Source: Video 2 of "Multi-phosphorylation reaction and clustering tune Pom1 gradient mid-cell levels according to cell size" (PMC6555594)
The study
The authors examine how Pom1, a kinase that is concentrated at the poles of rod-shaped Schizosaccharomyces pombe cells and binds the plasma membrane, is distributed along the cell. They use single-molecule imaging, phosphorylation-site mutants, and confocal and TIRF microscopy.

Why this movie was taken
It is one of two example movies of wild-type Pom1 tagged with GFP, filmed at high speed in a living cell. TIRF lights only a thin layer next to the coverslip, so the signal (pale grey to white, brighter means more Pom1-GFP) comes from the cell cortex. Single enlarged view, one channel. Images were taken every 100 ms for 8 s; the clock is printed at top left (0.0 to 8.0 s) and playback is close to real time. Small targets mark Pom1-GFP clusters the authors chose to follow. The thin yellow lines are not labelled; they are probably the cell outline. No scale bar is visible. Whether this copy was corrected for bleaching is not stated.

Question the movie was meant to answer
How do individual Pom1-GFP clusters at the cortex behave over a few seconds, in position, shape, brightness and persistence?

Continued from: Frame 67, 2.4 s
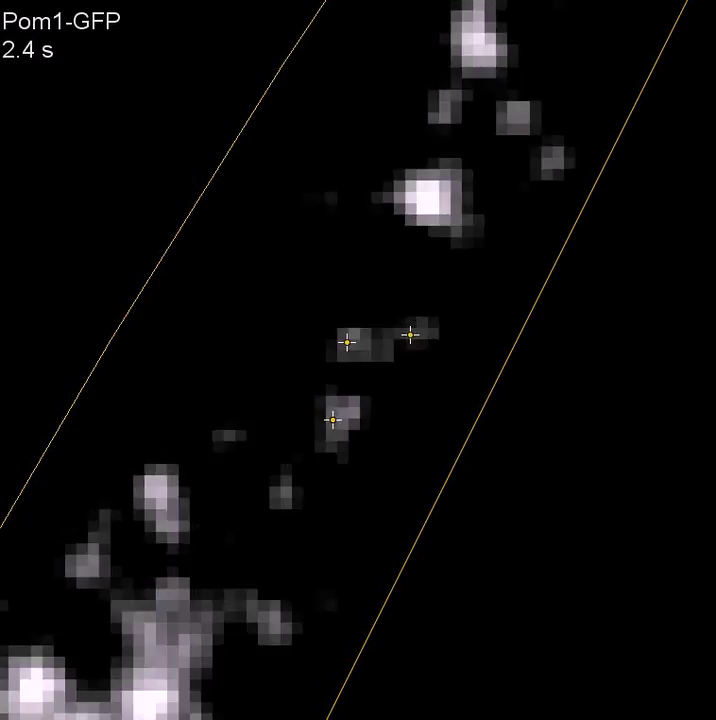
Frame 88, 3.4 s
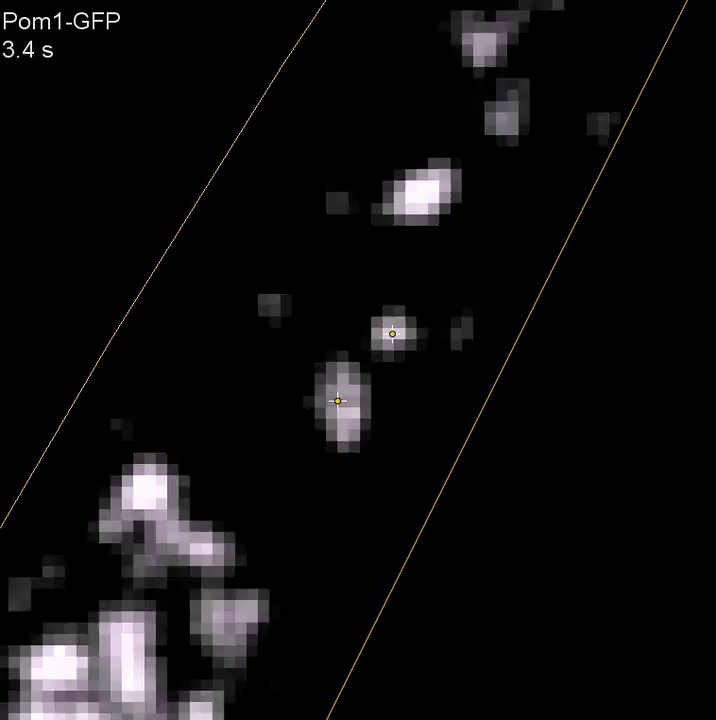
Pom1 maintains one cluster while its surroundings turn over. Beside the mass, the upper lobe tightens and saturates at 2.5 s, dips, saturates again by 2.7 s, dims at 2.9 s, and keeps a bright core almost in place to 3.4 s. Its bridges change repeatedly, from a curved tail to thin strands to a detached arch, then to thick arms. Pom1 is probably retained or replenished at the core, while lateral spreading and exchange remodel its surroundings.

The third marked cluster instead empties completely. It is bright at 2.7 to 2.8 s, thins to a streak, and by 3.2 s leaves no signal at its old site. The authors' track shifts toward the mass to a faint spot about a quarter of the presumed cell width away and splits in two at 3.2 s, one marker lying on dark membrane. At 3.3 s the old site refills while the stray spot fades, and by 3.4 s it holds an elongated patch. The spot could be an escaping fragment, but it is too faint to account for the loss, and rebinding at the site fits the refill.

The two weak marked pieces give way by 2.7 s to one cluster between them, consistent with coalescence but not proof of it; it compacts, almost vanishes at 3.3 s, then returns. Farther out, the rebuilt unmarked cluster declines unevenly to near absence at 3.3 s and regains a saturated core near the same site in that last step. The whole field more than doubles then, so membrane height or illumination may contribute.

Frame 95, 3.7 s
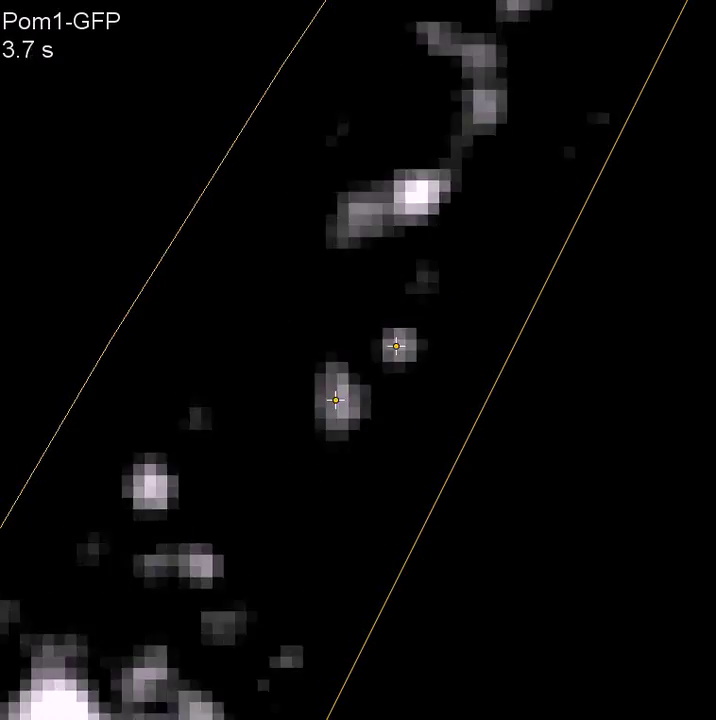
Pom1 clusters keep compact cores while the links between them come and go. Beside the mass, the upper lobe's arms consolidate by 3.5 s into a bright chain reaching the patch below, while the adjoining limb of the mass collapses to a dim spot. The chain then thins and breaks into dim pieces by 3.7 s. The core stays saturated until 3.6 s and weakens only afterwards, almost in place, so Pom1 is probably retained or replenished there longer than in its links.

The third marked cluster saturates at 3.5 s, nearly vanishes within 100 ms, then partly refills at the same site. The unmarked cluster farther out stays saturated and rounds up during that dip, arguing against a field-wide cause. Its core then shrinks as a side lobe and a thin strand to the refilled far patch appear, consistent with lateral spreading plus recruitment. The other marked cluster persists, moving by about one image pixel, too little to establish diffusion.

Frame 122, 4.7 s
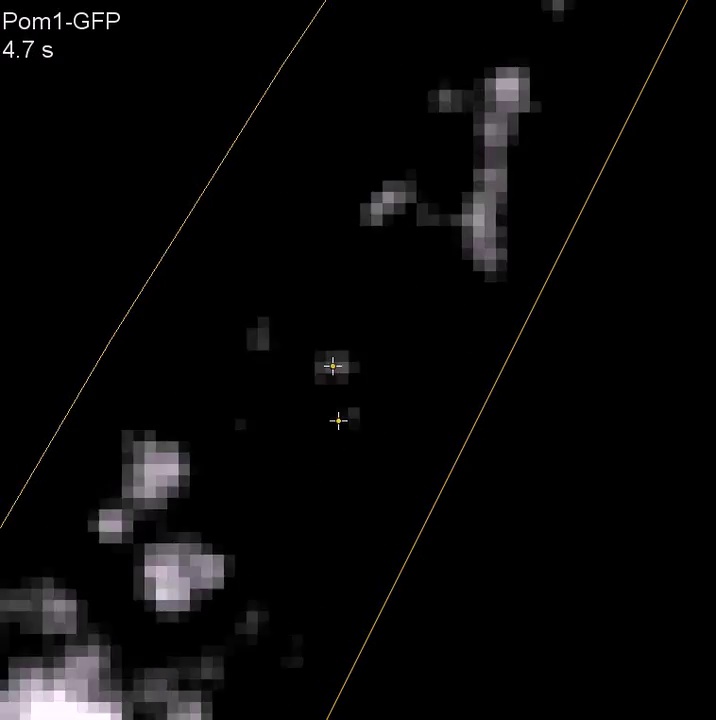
Pom1 disperses from the marked sites while staying concentrated nearer the mass. The third marked cluster refills to saturation at 4.1 to 4.2 s, then by 4.4 s dims and divides along its long axis. By 4.5 s its site is nearly empty. The authors track two descendants at 4.5 s, one at 4.6 s and two again at 4.7 s, about a seventh of the presumed cell width apart, one a dim patch and the other barely detectable. This fits fragmentation, with lateral spreading or detachment removing most of the Pom1, but specks this faint leave the number of pieces uncertain. The other marked cluster flares at 3.8 s, when a faint strand nearly links it to the unmarked cluster, then fades, and its track ends after 4.5 s.

Beside the mass, the lower patch saturates at 3.9 to 4.0 s, fades, and saturates again at 4.3 s while the upper lobe is still saturated. The upper lobe loses half its signal only in the next step. The lower patch's main gain therefore comes before the upper lobe's loss, arguing against transfer and for separate recruitment and detachment. The lower patch stays saturated as the marked sites empty, arguing against field-wide defocus, though local membrane height could contribute.

Farther out, the unmarked cluster loses its compact core by 4.2 s; by 4.7 s its surroundings hold a long, moderate chain, suggesting spreading plus fresh binding.

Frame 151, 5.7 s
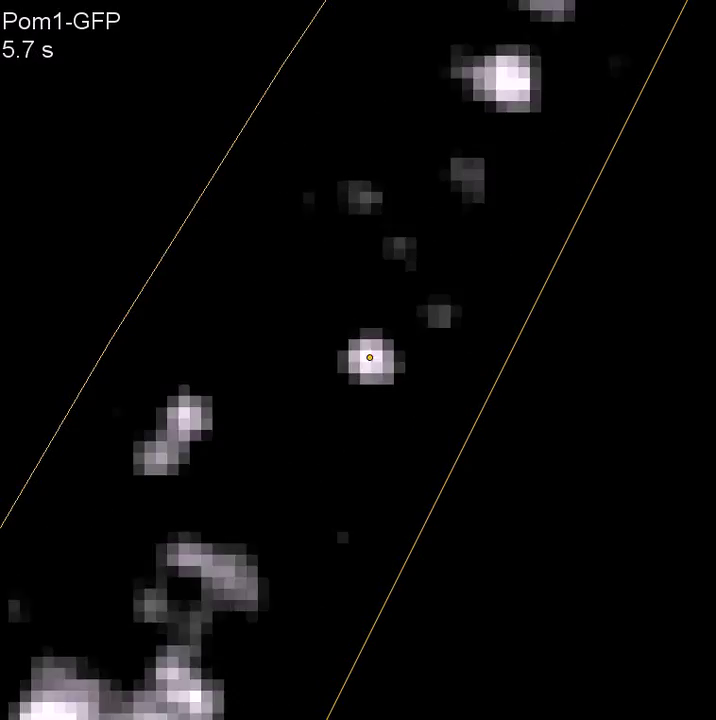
Pom1 gathers back into compact clusters far from the dense mass, while sites beside it empty and refill. The two weak marked descendants become one track by 4.8 s, and the upper patch saturates and rounds up by 5.2 s. Their separation at 4.7 s was therefore probably a low point rather than lasting fragmentation. A dim lower spot lingers until about 5.3 s, so recruitment fits better than simple fusion. The marked cluster then dims and resaturates by 5.7 s with its centre nearly fixed; most of its net shift came during early growth.

Farther out, the chain breaks up while its outer end grows into a large saturated cluster by 5.5 s, consistent with inward gathering plus cytosolic binding.

Beside the mass, the lower patch collapses at 5.0 s, then returns as a curved strand and a changing network. The upper lobe fades to specks at 5.5 s, then returns as two lobes. The far cluster peaks during that dip, arguing against field-wide defocus, though local membrane height may contribute.

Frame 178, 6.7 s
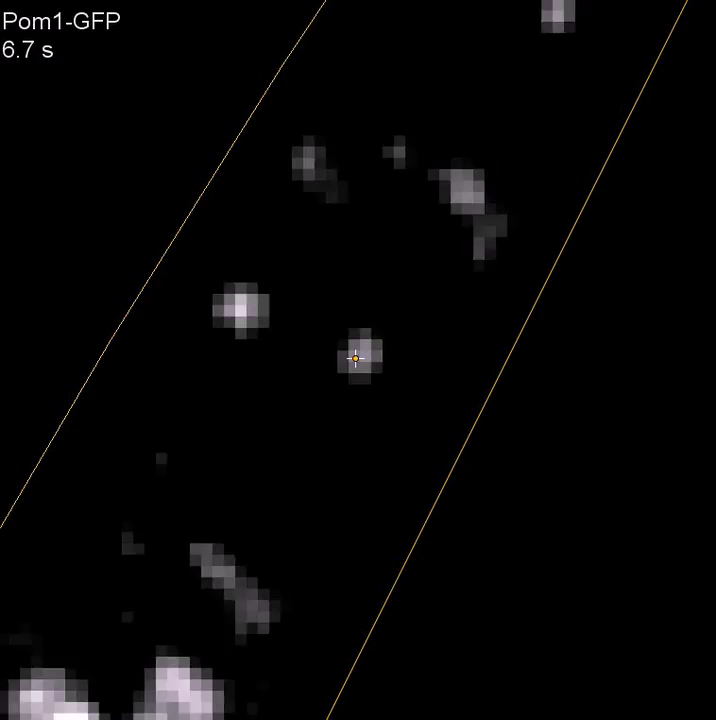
Pom1 holds one cluster at high density for most of a second while neighbouring clusters disperse. The marked cluster's core stays saturated in every image from 5.7 to 6.5 s, although the patch contracts briefly at 5.9 s. Its signal is greatest near 6.2 s, then runs down over about half a second, roughly fourfold, to a dim remnant at 6.7 s. Its centre shifts by only about one image pixel. Recruitment or retention probably offset loss until the balance tipped toward detachment or spreading below the display threshold; the run-down over several images is slower than the one-step losses seen earlier.

Beside the mass, the two lobes join by 6.0 s, but fade by 6.3 s and leave only a speck by 6.7 s, so their joining did not stabilise them. The network below breaks, reconnects, shrinks to one dim spot and returns as a thin strand. Farther out, the large cluster dims by 5.9 s and is nearly gone by 6.2 s. The marked cluster regrows from 5.9 s during that loss, arguing against field-wide defocus.

Nearer the opposite cell side, close to where the first marked cluster sat at the start, a flickering faint site becomes a compact bright cluster as the marked one dims. Dark membrane separates them, so cytosolic binding or local gathering is likelier than direct transfer.

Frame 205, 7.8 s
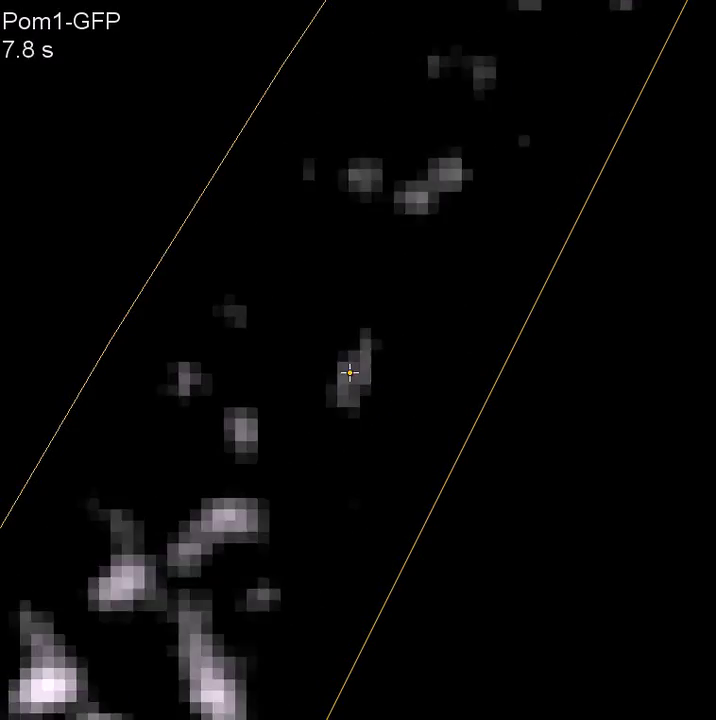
Pom1 abruptly repopulates the cortex beside the dense mass. The strand there briefly strengthens by 6.8 s and curves to meet a saturated cluster at the mass edge by 7.0 s, then breaks into separate dim spots through 7.4 and 7.6 s. An arched strand re-forms at 7.7 s, and by 7.8 s thick arms and a bright patch occupy this region, with signal up more than twofold in that step, and a nearly empty limb of the mass has refilled. The adjoining saturated part of the mass shrinks and extends an arm, so lateral spreading may contribute, but recruitment from the cytosol or an undetected pool is probably needed too.

Farther out, one patch flares from nothing at 7.5 to 7.6 s and collapses by 7.7 s. A second, outermost patch brightens as it goes, then almost vanishes at 7.8 s, just as the region by the mass fills. That opposite change argues against a field-wide focus change.

The marked site nearly empties at 7.0 s, then recovers only modestly, alternating between elongated and compact shapes. It shifts by one to two image pixels, so the site outlasts its dense state. The compact cluster nearer the opposite cell side disperses by 7.0 s and returns only faintly.

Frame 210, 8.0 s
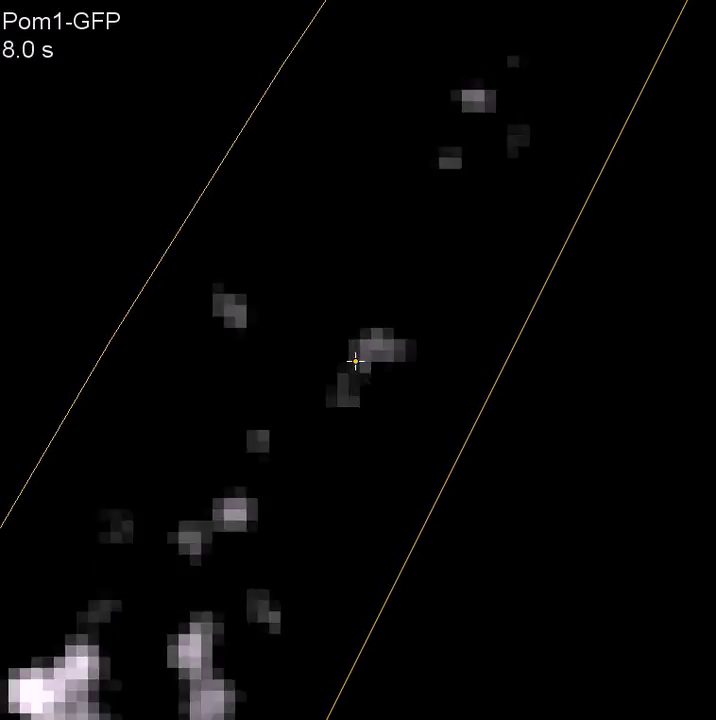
Pom1's repopulation beside the dense mass is partly undone within 200 ms. At 7.9 s the bright patch there tightens into a saturated cluster nearer the mass as its arm thins. By 8.0 s it has collapsed to a faint remnant, while the still-saturated mass extends an arm toward its former site. This could be coalescence, but detachment with separate rearrangement of the mass fits too. The arched strand dims and narrows into two weakly joined spots, whereas the refilled limb persists.

The marked cluster brightens and broadens at 7.9 s, then becomes a sideways upper patch with a dim tail, still tracked as one. Its centre shifts by only about a pixel per step, partly because content changes sides, so bodily diffusion is not established. The far patch shrinks meanwhile.

Over 8 s, cluster sites often outlast their content and shape. Pom1 probably combines lateral rearrangement with membrane binding and release, although TIRF intensity alone cannot separate their contributions or exclude membrane-height effects.

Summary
Pom1 binds the cytosolic face of the plasma membrane. In one model, Tea4–PP1 promotes its binding near the poles and autophosphorylation releases it as it spreads (PMC4547846); in another, preassembled clusters bind and leave as units (PMC6524964). Here Pom1-GFP is densest in a mass at one end, probably toward a pole, and breaks into unequal clusters along the cell side.

Clusters repeatedly lost and regained signal: a bright marked cluster nearly vanished by 0.1 s, and a new compact one formed on sparsely occupied membrane by 0.8 s. Patches joined and separated beside the mass (1.0–1.4 s, 3.4–3.7 s). The longest-tracked site fell below detection at 0.9, 1.6 and 3.2 s, was nearly empty at 4.5–4.7 s, and refilled each time. It then kept a saturated core from 5.7 to 6.5 s before running down by 6.7 s.

Displayed signal falls about fivefold or more along the cell side over 8 s, so bleaching probably overlies this turnover. Lateral rearrangement combined with membrane binding and release probably explains the pattern.

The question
The movie answers this partly. Brightness and shape change within single 100 ms steps: the correlation of local brightness drops to about 0.6 after one image and to near zero by about 1.2 s. Regions share only about a tenth of their step-to-step variation, so most change is local, but some of the fastest part may be photon noise or blinking. Position usually changes less per step. The long track ends about a quarter of the presumed cell width from its start, but most of that shift falls between 4.4 and 5.0 s while the site was nearly empty, so it is not clean evidence of diffusion. Persistence varies: two early tracks end near 1.3 and 4.5 s, while one lasts throughout, with gaps. Apparent fusion and fragmentation occur, but often reverse (4.5–4.8 s). One intensity channel cannot separate lateral flow from cytosolic exchange, and the display threshold and clipping hide dim pools and true peaks.

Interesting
1. Pom1 often returns near emptied sites (1.6–1.9, 2.1–2.2, 3.2–3.4 s). Among 32 vanishing clusters in the first 4.5 s, a peak reappeared at the site within 0.4 s two to three times as often as a fifth of a cell width away. Other work found Pom1 clusters confined in membrane microdomains in cells but not on synthetic bilayers (PMC6524964), so a domain, scaffold or undetected seed might retain the site. Confidence is moderate for recurrence and low for the cause. Co-imaging a membrane marker would control for height.

2. The long track ends near where its neighbour sat at 3.7 s: the upper part of its final patch lies close to that site. Because the shift crossed a nearly empty interval, Pom1 may have moved, or tracking may have passed to newly bound Pom1. Confidence in the overlap is moderate, and in transfer low. Sparse photoconversion of Pom1 in one cluster would distinguish them.

3. Dense clusters can form or collapse in 100–200 ms while neighbours change oppositely. This could reflect whole clusters landing and leaving, cooperative binding, phosphorylation-driven release, or noise from few molecules. The fast loss of correlation is similar in the companion movie of the Pom1 3A mutant, so it does not by itself point to phosphorylation at those sites, although kinase-dead Pom1 clusters stay longer on synthetic membranes (PMC6524964). Confidence is moderate that the changes are local, low for mechanism. Fixed cells would give the noise level, using calibrated raw intensities.

